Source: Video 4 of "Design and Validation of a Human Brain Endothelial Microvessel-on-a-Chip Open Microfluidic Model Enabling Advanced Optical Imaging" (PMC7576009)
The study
The authors build an open chip with a hollow channel (lumen, made with a 100 µm needle) through a collagen I gel, line it with TY10 human brain microvascular endothelial cells under one-way flow, and image it live.

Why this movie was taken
It belongs to the permeability tests. Medium with a fluorescent human IgG1 antibody (hmAb-AF568) flows through the lumen at 1 µl/min; spinning disk confocal, 40x water objective. The caption says a TY10 monolayer lines the lumen; Movies 4 and 5 have identical captions, so which run this is remains unsure. The cells carry no stated label; colour is antibody fluorescence intensity (blue low, red high; bar about 500-2800). Left: image over time, scale bar 30 µm. Right: full plot of intensity by position (µm) and time (0-600 s), present from the first frame; its dashed line at 0 is not explained. 301 frames, so about 2 s apart.

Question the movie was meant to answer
How is antibody fluorescence distributed between the lumen and the surrounding collagen over time?

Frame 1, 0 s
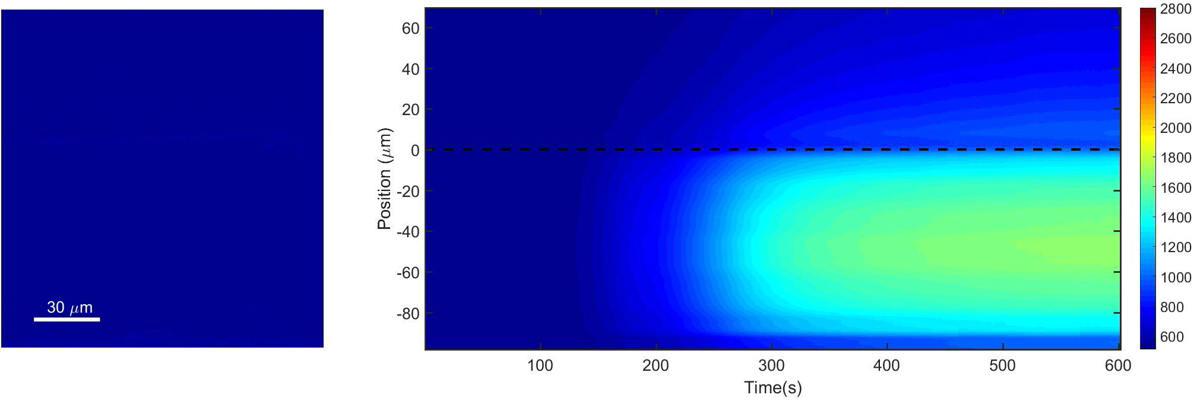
Human brain endothelial cells (TY10) are described as forming a monolayer around a channel in collagen I, separating flowing medium from a matrix that stands in for the tissue around a brain capillary or venule. In brain vessels generally, tight junctions seal the gaps between cells and vesicle traffic is low, so an IgG of about 150 kDa crosses very slowly, either through junctional leaks or by transcytosis. The collagen is porous and should let antibody diffuse over tens of micrometres within minutes, so the endothelium should be the main restriction. The experiment adds labelled antibody on the blood side and asks how much reaches the matrix.

At 0 s the antibody has not detectably arrived: lumen and collagen both sit at the bottom of the intensity scale. Barely visible flecks along the upper edge of the future lumen probably come from the cell layer, perhaps autofluorescence or a trace of antibody. This uniform darkness is the baseline and says nothing yet about barrier tightness.

The plot already summarises the whole run: a lumen about 90 µm wide, below a dashed line that probably marks the vessel wall, fills after roughly 130 s, while the collagen stays much dimmer.

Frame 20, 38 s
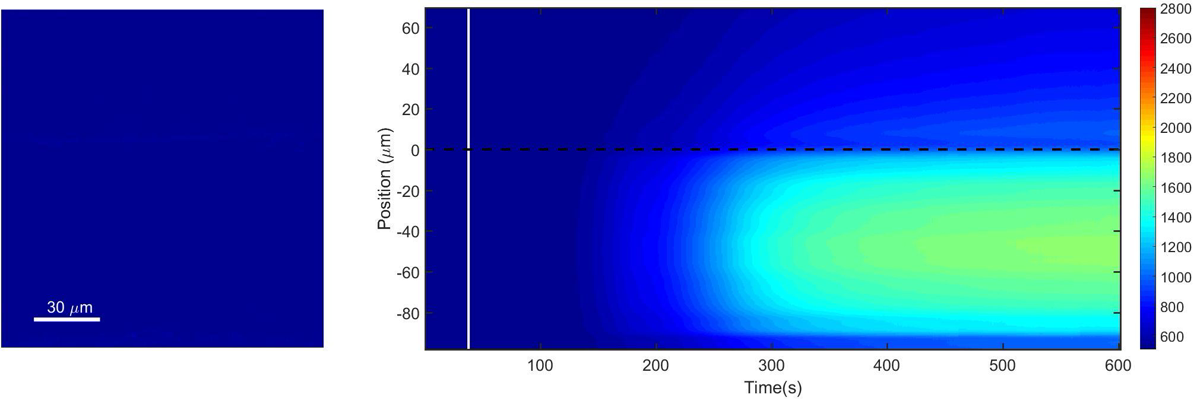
The antibody still has not reached this stretch of vessel: lumen and collagen both stay at the bottom of the scale through 38 s, so the endothelium has not yet been challenged and its barrier remains untested.

The wait probably reflects plumbing rather than cell behaviour. At 1 µl/min, medium in a channel roughly 100 µm wide should average about 2 mm/s, crossing this field in a fraction of a second. The delay of roughly 130 s shown in the plot therefore corresponds to about 2 µl of antibody-free medium, most likely in the inlet and tubing upstream, if flow and recording started together.

The faint flecks along the upper wall keep the same places and strength from the first frame, joining into a thin, unbroken line with a few brighter patches. A fixed structure, probably weak autofluorescence of the endothelial cells or a contrast at the cell-collagen boundary, fits this better than camera noise, and the lack of growth argues against antibody accumulating on the cells. The flat signal also gives a steady background, against which a later rise in the collagen can be judged.

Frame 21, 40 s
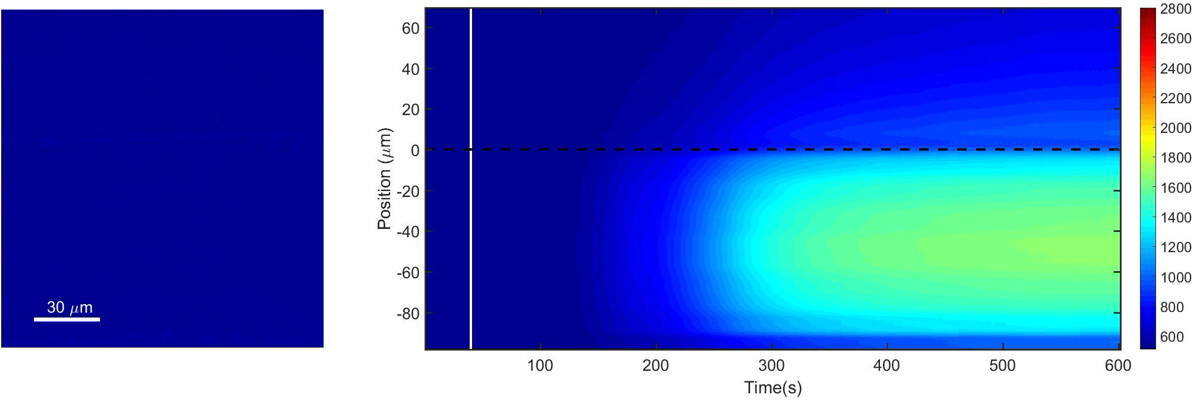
The vessel is still waiting for antibody. Lumen and collagen remain at the bottom of the intensity scale, so over these 2 s the endothelium has had no measurable load to hold back, and nothing can yet be said about its permeability.

The one faint feature is the thin line along the upper wall, within a few micrometres of the plot's zero position, unchanged since the start. This supports reading the dashed line as the vessel wall. Its steadiness fits a standing property of the wall, such as weak endothelial autofluorescence or contrast at the cell-collagen boundary; antibody left from an earlier exposure cannot be excluded. With no rise in the lumen beside it, antibody binding from newly arrived medium is unlikely.

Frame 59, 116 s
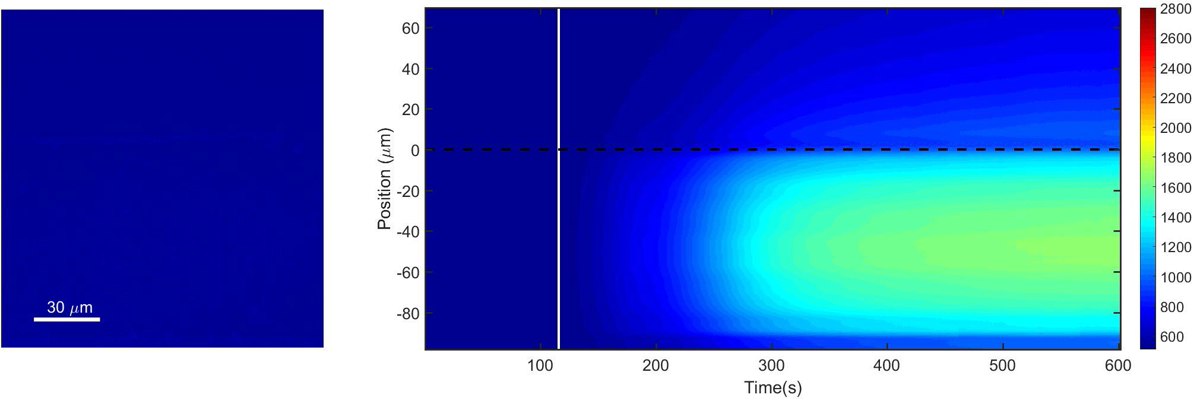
The first antibody is now entering this stretch of vessel. The lumen stays at baseline through 104 s, then its midline lifts by about 10 units from 106 s and by about 20 at 116 s, while fluid beside the upper wall has risen only about half as much and the collagen beyond stays at or near baseline. The rise holds and builds over several successive frames, so it is a weak leading edge rather than flicker. This fits the plot, whose first intensity step comes at about 130 s and earliest near the lumen's midline. Medium moves fastest along the axis, and mixing in the upstream tubing would blur the antibody front.

The faint standing signal lies along the lower wall as well as the upper, and does so before any lumen rise. That strengthens the case for weak endothelial autofluorescence or a contrast at the cell-collagen boundary, rather than newly bound antibody. With almost no antibody in the lumen, the dark collagen still says nothing about barrier tightness.

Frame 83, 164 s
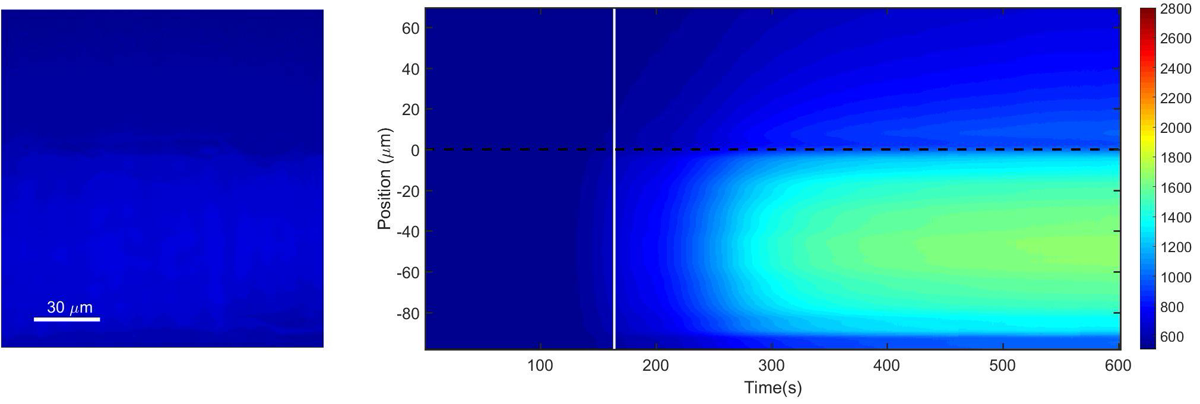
Labelled antibody is now unmistakable in this vessel, so the endothelium is under measurable load for the first time. Midline lumen signal builds on the weak start before 116 s, standing about 35 units above baseline by 120-130 s and about 140-150 by 164 s. The rise takes tens of seconds although medium should cross the field in under a second, so it probably tracks an antibody front smeared out upstream.

The antibody signal drops sharply at the upper wall, which supports the dashed line as the lumen boundary. The collagen beyond stays near baseline; its slight lift close to the wall could be early leakage or out-of-focus lumen light. This contrast is too young to measure permeability.

Patches and cross-streaks inside the lumen hold their places from 148 to 164 s, so they cannot be drifting antibody; uneven cells on the lower wall probably distort the light. The midline excess also persists to 600 s in the plot, so I now credit the greater depth of fluid there more than faster axial flow.

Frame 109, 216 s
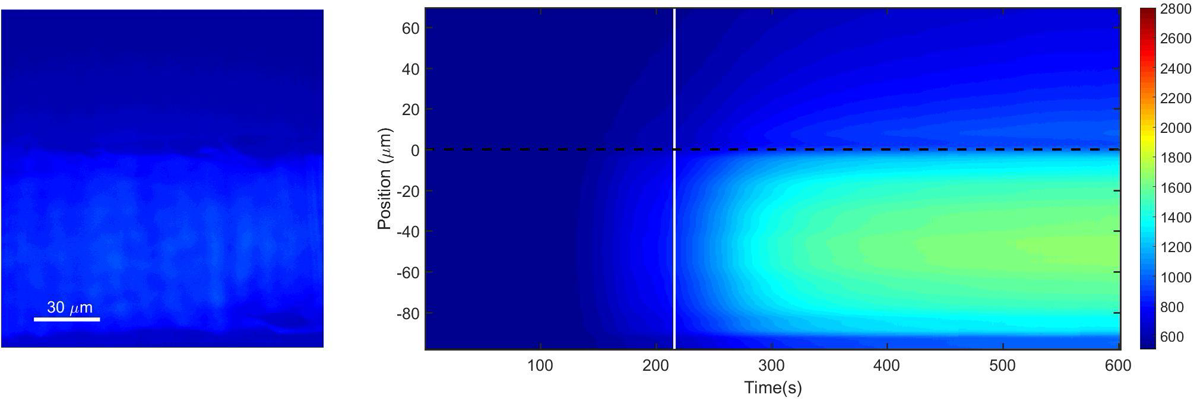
The endothelium now faces a quickly growing antibody load and is keeping most of it inside the vessel. Lumen signal climbs from just above baseline to roughly 900-1000 along the midline, rising faster after about 198 s as the main part of the smeared antibody front probably arrives. The collagen stays close to baseline, with a weak lift that fades away from the wall.

A thin, dim band with small bulges follows the upper wall, darker than the lumen and, in places, than the collagen just beyond. It probably marks endothelial cell bodies that exclude antibody. The plot keeps a similar dip at the wall later on, with slightly brighter collagen behind it; lumen glare alone should simply fade outward, so some antibody may be crossing, though wall optics could also produce the dip.

The lumen's patches brighten in place with the surrounding fluid, favouring fixed optical distortion over antibody accumulating on cells. With the load still rising, permeability cannot yet be judged.

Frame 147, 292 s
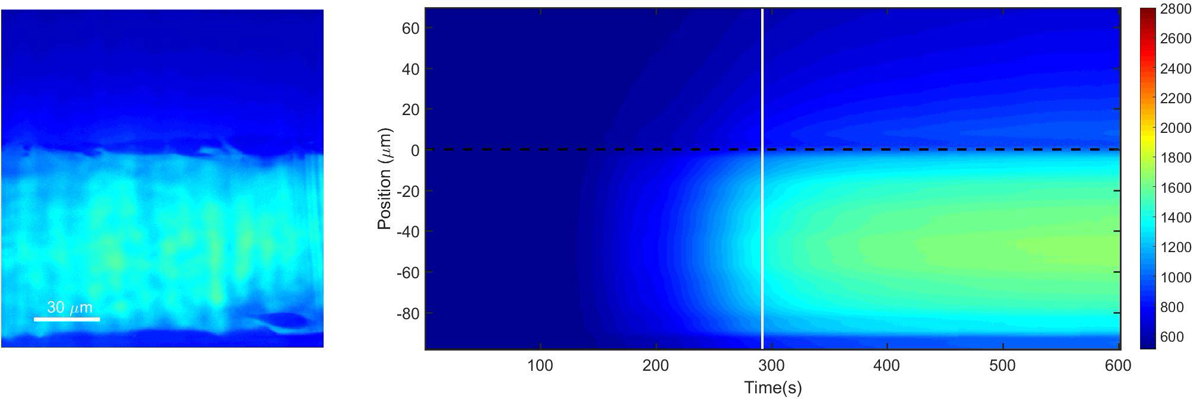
The endothelium is now holding back a much steeper antibody difference. Midline lumen signal climbs from just over 900 to roughly 1400 as the main antibody front arrives, while the collagen about 10 µm beyond the wall reaches only about 800.

The brighter fluid silhouettes the cells. Flattened, lens-shaped dark bodies along the upper wall stay dark and in place, probably TY10 cells excluding antibody. At the lower wall a spindle-shaped body, about 20 µm long and 6 µm thick, lies clear of the wall layer, with a wedge of antibody-bearing fluid beneath it. It is probably a cell attached by one end or overriding its neighbours. These silhouettes strengthen the cell-body reading of the dark band.

At two places the upper band is notched by antibody signal, and at one an oblique streak reaches toward its outer edge. Antibody probably fills clefts or overlaps between neighbouring cells there. No distinct plume spreads into the collagen beyond, so these are not proven leaks.

The collagen brightens broadly, most near the wall, and is now clearly brighter than the cell bodies in between. That favours some antibody having crossed, possibly outside this plane, though out-of-focus lumen light could still contribute.

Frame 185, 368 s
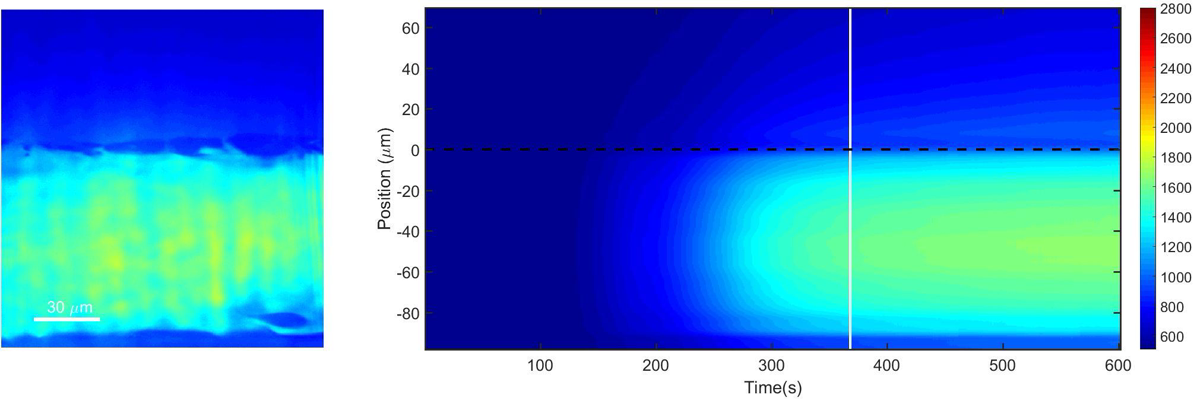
The antibody load is now levelling off while the matrix outside keeps filling, so the endothelium is working as a partial barrier. Midline lumen signal rises from about 1400 to 1600, more slowly than before, probably because the tail of the smeared front is bringing fluid close to its final concentration. Collagen about 10 µm beyond the wall climbs to roughly 910, and its gradient extends farther outward.

Lumen glare would also grow with the load, but should stay a fixed fraction of it. Above baseline, collagen 12 µm out carried about 0.30 of the average lumen signal at 190-234 s, 0.34 at 292 s and 0.38 now. That growing share favours antibody crossing the wall and diffusing through the gel.

The endothelial cell bodies keep their shapes and stay darker than the fluid and nearby collagen, so there is no sign of retraction or marked uptake. The oblique cleft also persists without a plume. The brightest collagen instead lies more than 40 µm along the wall, behind the tapered end of another cell and about 10 µm from the second antibody-filled notch. Crossing may be easier near that contact or outside this plane, although uneven glare could add to the patch.

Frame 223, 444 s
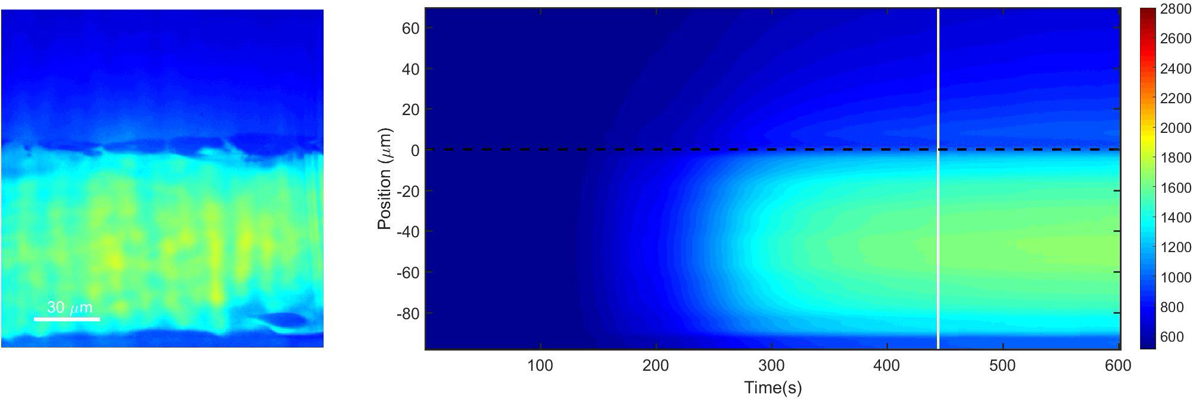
The endothelium now faces a nearly steady antibody load, and one of its cells is changing its surface. From about 404-410 s a small dark spot appears in the fluid against the luminal face of the largest cell on the upper wall, beside the oblique cleft. It grows in place to a strip of dark patches about 11 µm long and 3 µm thick by 430-444 s. Growth on the spot beside the cell suggests membrane protrusions, such as a ruffle or cluster of blebs, although debris caught from the flow is possible. In other confluent endothelia, local lamellipodia extend and withdraw frequently and help maintain barrier function (PMC4320108); whether this structure does so is unknown.

The matrix is still gaining signal. Midline lumen signal rises from about 1600 to 1650, while collagen 10 µm beyond the wall gains about 45 units, to roughly 950, so its share of the lumen signal keeps growing. Glare alone should level off with its source, so this favours real crossing. IgG diffuses only slightly more slowly in a cell-free collagen gel than in solution (PMC3842966), so antibody that crosses should spread tens of micrometres in about a minute.

The main cell bodies do not retract or fill with antibody, and a hairline seam between two of them on the upper wall stays put, probably a cell-cell contact. No plume leaves it or the oblique cleft, so the route across, junctional or vesicular, is unresolved.

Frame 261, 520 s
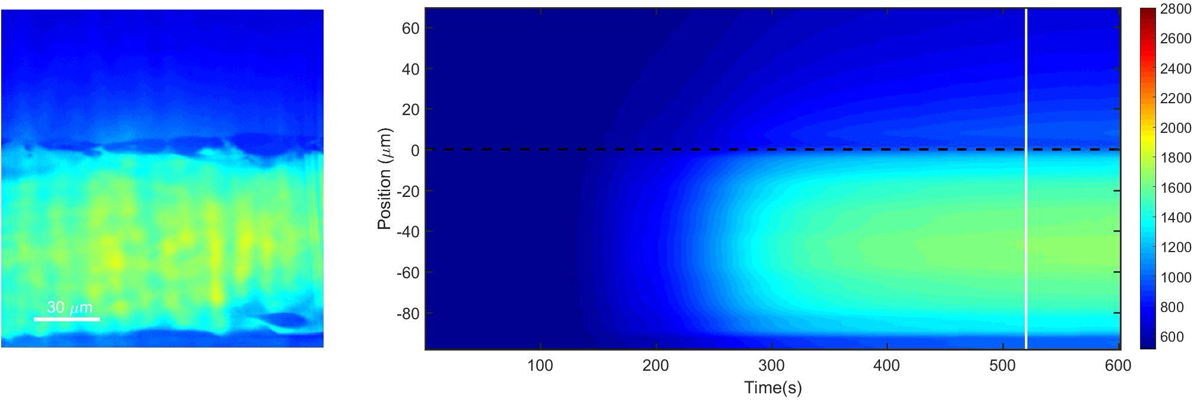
The endothelium is holding a nearly steady difference in antibody while a slow gain in the matrix continues. Midline lumen signal rises by only about 27 units, but collagen 10 µm beyond the wall rises by about 35, and collagen 40 µm out by a similar 27. Glare should add only a fraction of any lumen rise, so gains as large as the lumen's own strengthen the case for slow crossing followed by diffusion through the gel.

The surface structure on the largest upper-wall cell now shrinks. Its dark strip, about 11 µm long near 456 s, contracts to some 5-7 µm and breaks into small spots by about 500-520 s. Withdrawal or fragmentation of membrane protrusions would explain this; detached debris being cleared is less likely because the spots stay beside the cell.

The main cell bodies keep their outlines, and the oblique cleft still reaches toward the outer edge of the layer without a plume. The spindle-shaped cell near the lower wall stays dark after more than five minutes under load, though fluid beneath it is filled with antibody. There is no retraction or bulk uptake. Antibody carried in vesicles could be too sparse to see here, so transcytosis and diffuse junctional leakage both remain possible.

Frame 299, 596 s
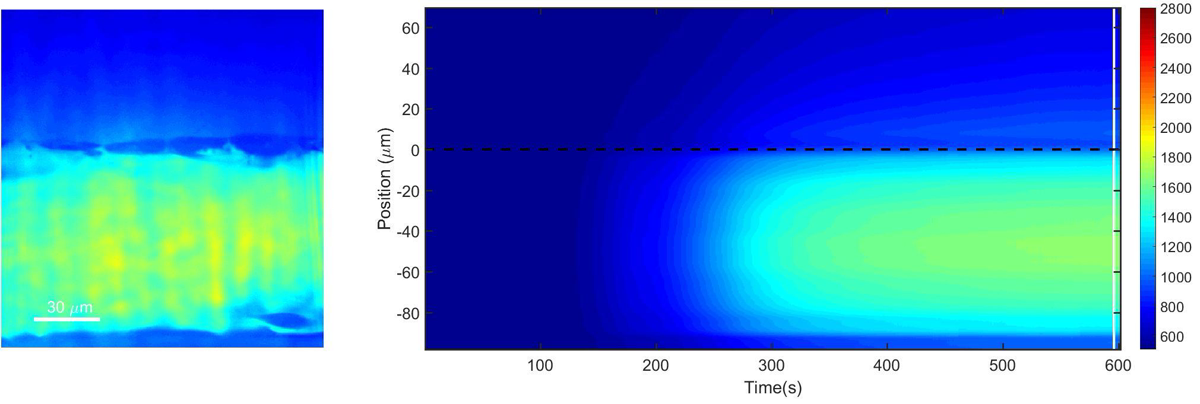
The endothelium remains a partial barrier while one cell-cell contact is reshaped. The oblique cleft on the upper wall reaches toward the outer edge until about 552 s, with a small dark spot appearing inside it near 540 s. By about 568 s its outer limb has lost half its contrast, leaving a blunter, peaked pocket of antibody facing the lumen. A second small dark spot appears from about 546 s in the notch under the adjoining cell. Neighbouring cell margins probably closed together over the outer part of the cleft, although a shift of the thin flaps through the imaging plane would look similar. The large cell bodies beside it do not retract, and no plume appears behind.

The load is almost flat: midline lumen signal gains only about 11 units, while collagen 10 µm beyond the wall gains about 16. Collagen 12 µm out now carries about 0.43 of the average lumen signal above baseline, against 0.30 at 190-234 s. If glare stayed a fixed fraction of the lumen signal, roughly a third of the collagen signal there cannot be glare, which makes slow crossing the likelier reading.

The gain is broad, still clear 60 µm out, and fits diffusion through porous gel behind a restrictive wall. It does not reveal the route, and a permeability would need a directly measured glare fraction.

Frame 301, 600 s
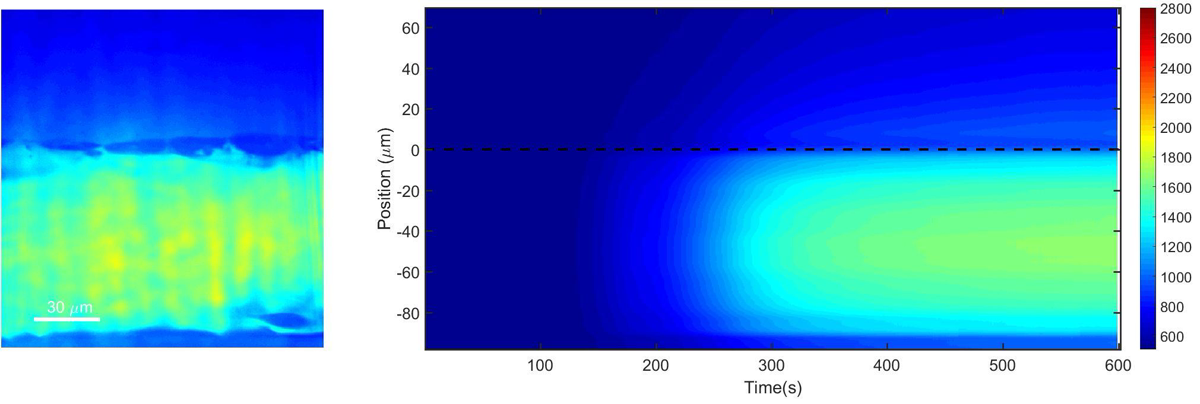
The endothelium makes one last quick change at the same contact. Between 596 and 600 s a dark outgrowth, about 4 µm across, fills part of the antibody-filled notch under the cell beside the former oblique cleft. It reaches the thin flap on the lumen side and cuts off a small pocket of antibody. Growth over micrometres in a few seconds is faster than crawling membrane usually moves and fits a bleb, or a thin flap shifting into the plane. The recording ends before showing whether it lasts. The other cell bodies and contacts hold their shapes.

Antibody stays concentrated in the lumen, at about 1700 along the midline, against about 980-1000 in collagen some 10 µm beyond the wall. Crossing as slow as the earlier trend suggests would add far too little in 4 s to detect, so this stability does not mean that crossing has stopped. The cells have been exposed for about eight minutes, near full load for roughly four.

The run therefore answers its question as a distribution: a bright lumen, a sharp drop at the cell layer, and a weak collagen gradient that was still rising late on. Endothelial restriction with slow leakage is the likeliest explanation, while its rate and the route across are unresolved.

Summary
Human brain endothelial cells (TY10) line a channel in collagen I and separate flowing antibody from a matrix standing in for brain tissue. Lumen and collagen stay at baseline until labelled IgG arrives, faintly from about 106 s and unmistakably by 148-164 s, a delay probably set by upstream plumbing. The midline lumen climbs to just over 900 at 216 s and 1400 at 292 s, then levels off near 1650-1700 from 444 to 600 s. The brightening fluid silhouettes the endothelial cells: flattened dark bodies along the upper wall and a spindle-shaped one near the lower wall with antibody beneath it. The main bodies neither retract nor fill, but one region of the upper wall is active. A dark surface structure grows there from about 404 s and shrinks after about 456 s, an oblique cleft closes down at about 552-568 s, and a dark outgrowth cuts across a neighbouring notch at 596-600 s. Collagen 10 µm beyond the wall reaches about 800 at 292 s and 980-1000 by 600 s, fading outward. The likeliest reading is a cell layer that strongly restricts IgG while a little crosses and diffuses through the gel, with out-of-focus lumen light adding to the collagen signal.

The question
The movie answers the distribution clearly but barrier tightness only partly. At 0 and 116 s the collagen is essentially at baseline. From 292 s antibody signal is high in the lumen, drops sharply at the endothelial layer and continues as a weak gradient in the collagen. From 444 to 600 s collagen 10 µm out gains more than the lumen midline does (about 50 against 38 units). Above baseline, collagen 12 µm out rises from 0.30 of the average lumen signal at 190-234 s to 0.43 at the end. Glare should stay a fixed fraction, so about a third of that final signal is best explained by antibody that crossed; the rest may be glare or earlier leakage. The same study's cell-free channel shows no lumen-collagen step, but it carried 10 kDa dextran, so it supports restriction by the cells only qualitatively. Exposure lasted about eight minutes, near full load for about four.

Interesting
First, the oblique cleft on the upper wall fills with antibody, never sends a plume outward, and then loses its outer limb, while dark structures form and shrink beside it. Cell margins may be resealing their contact through local protrusions, as other confluent endothelia do to maintain barrier function (PMC4320108). The shape changes are clear; their cause is uncertain, because thin flaps could shift through the plane. Imaging membrane and actin labels with VE-cadherin and claudin-5 in three dimensions, with and without Rac1 or myosin II inhibition, would test this.

Second, the brightest collagen lies behind the tapered end of one cell, about 10 µm from a second antibody-filled notch, and the rise in its share of the lumen signal is also largest around there. A leaky contact there or out of plane is possible; confidence is low. Transcytosis seems less likely to dominate if these cells behave like stem-cell-derived brain endothelium, where IgG transport was nonspecific and only about 0.16% crossed in an hour (PMC7048754). A small tracer run alongside and cooling to slow vesicle traffic would help separate the routes.

Third, the spindle-shaped cell stays dark for over five minutes although antibody fills the space beneath it. It is probably attached at one end or overriding other cells, and its exclusion suggests an intact membrane, with moderate confidence. Nuclear, membrane and viability dyes with longer imaging would distinguish a loosening cell from a settled one.

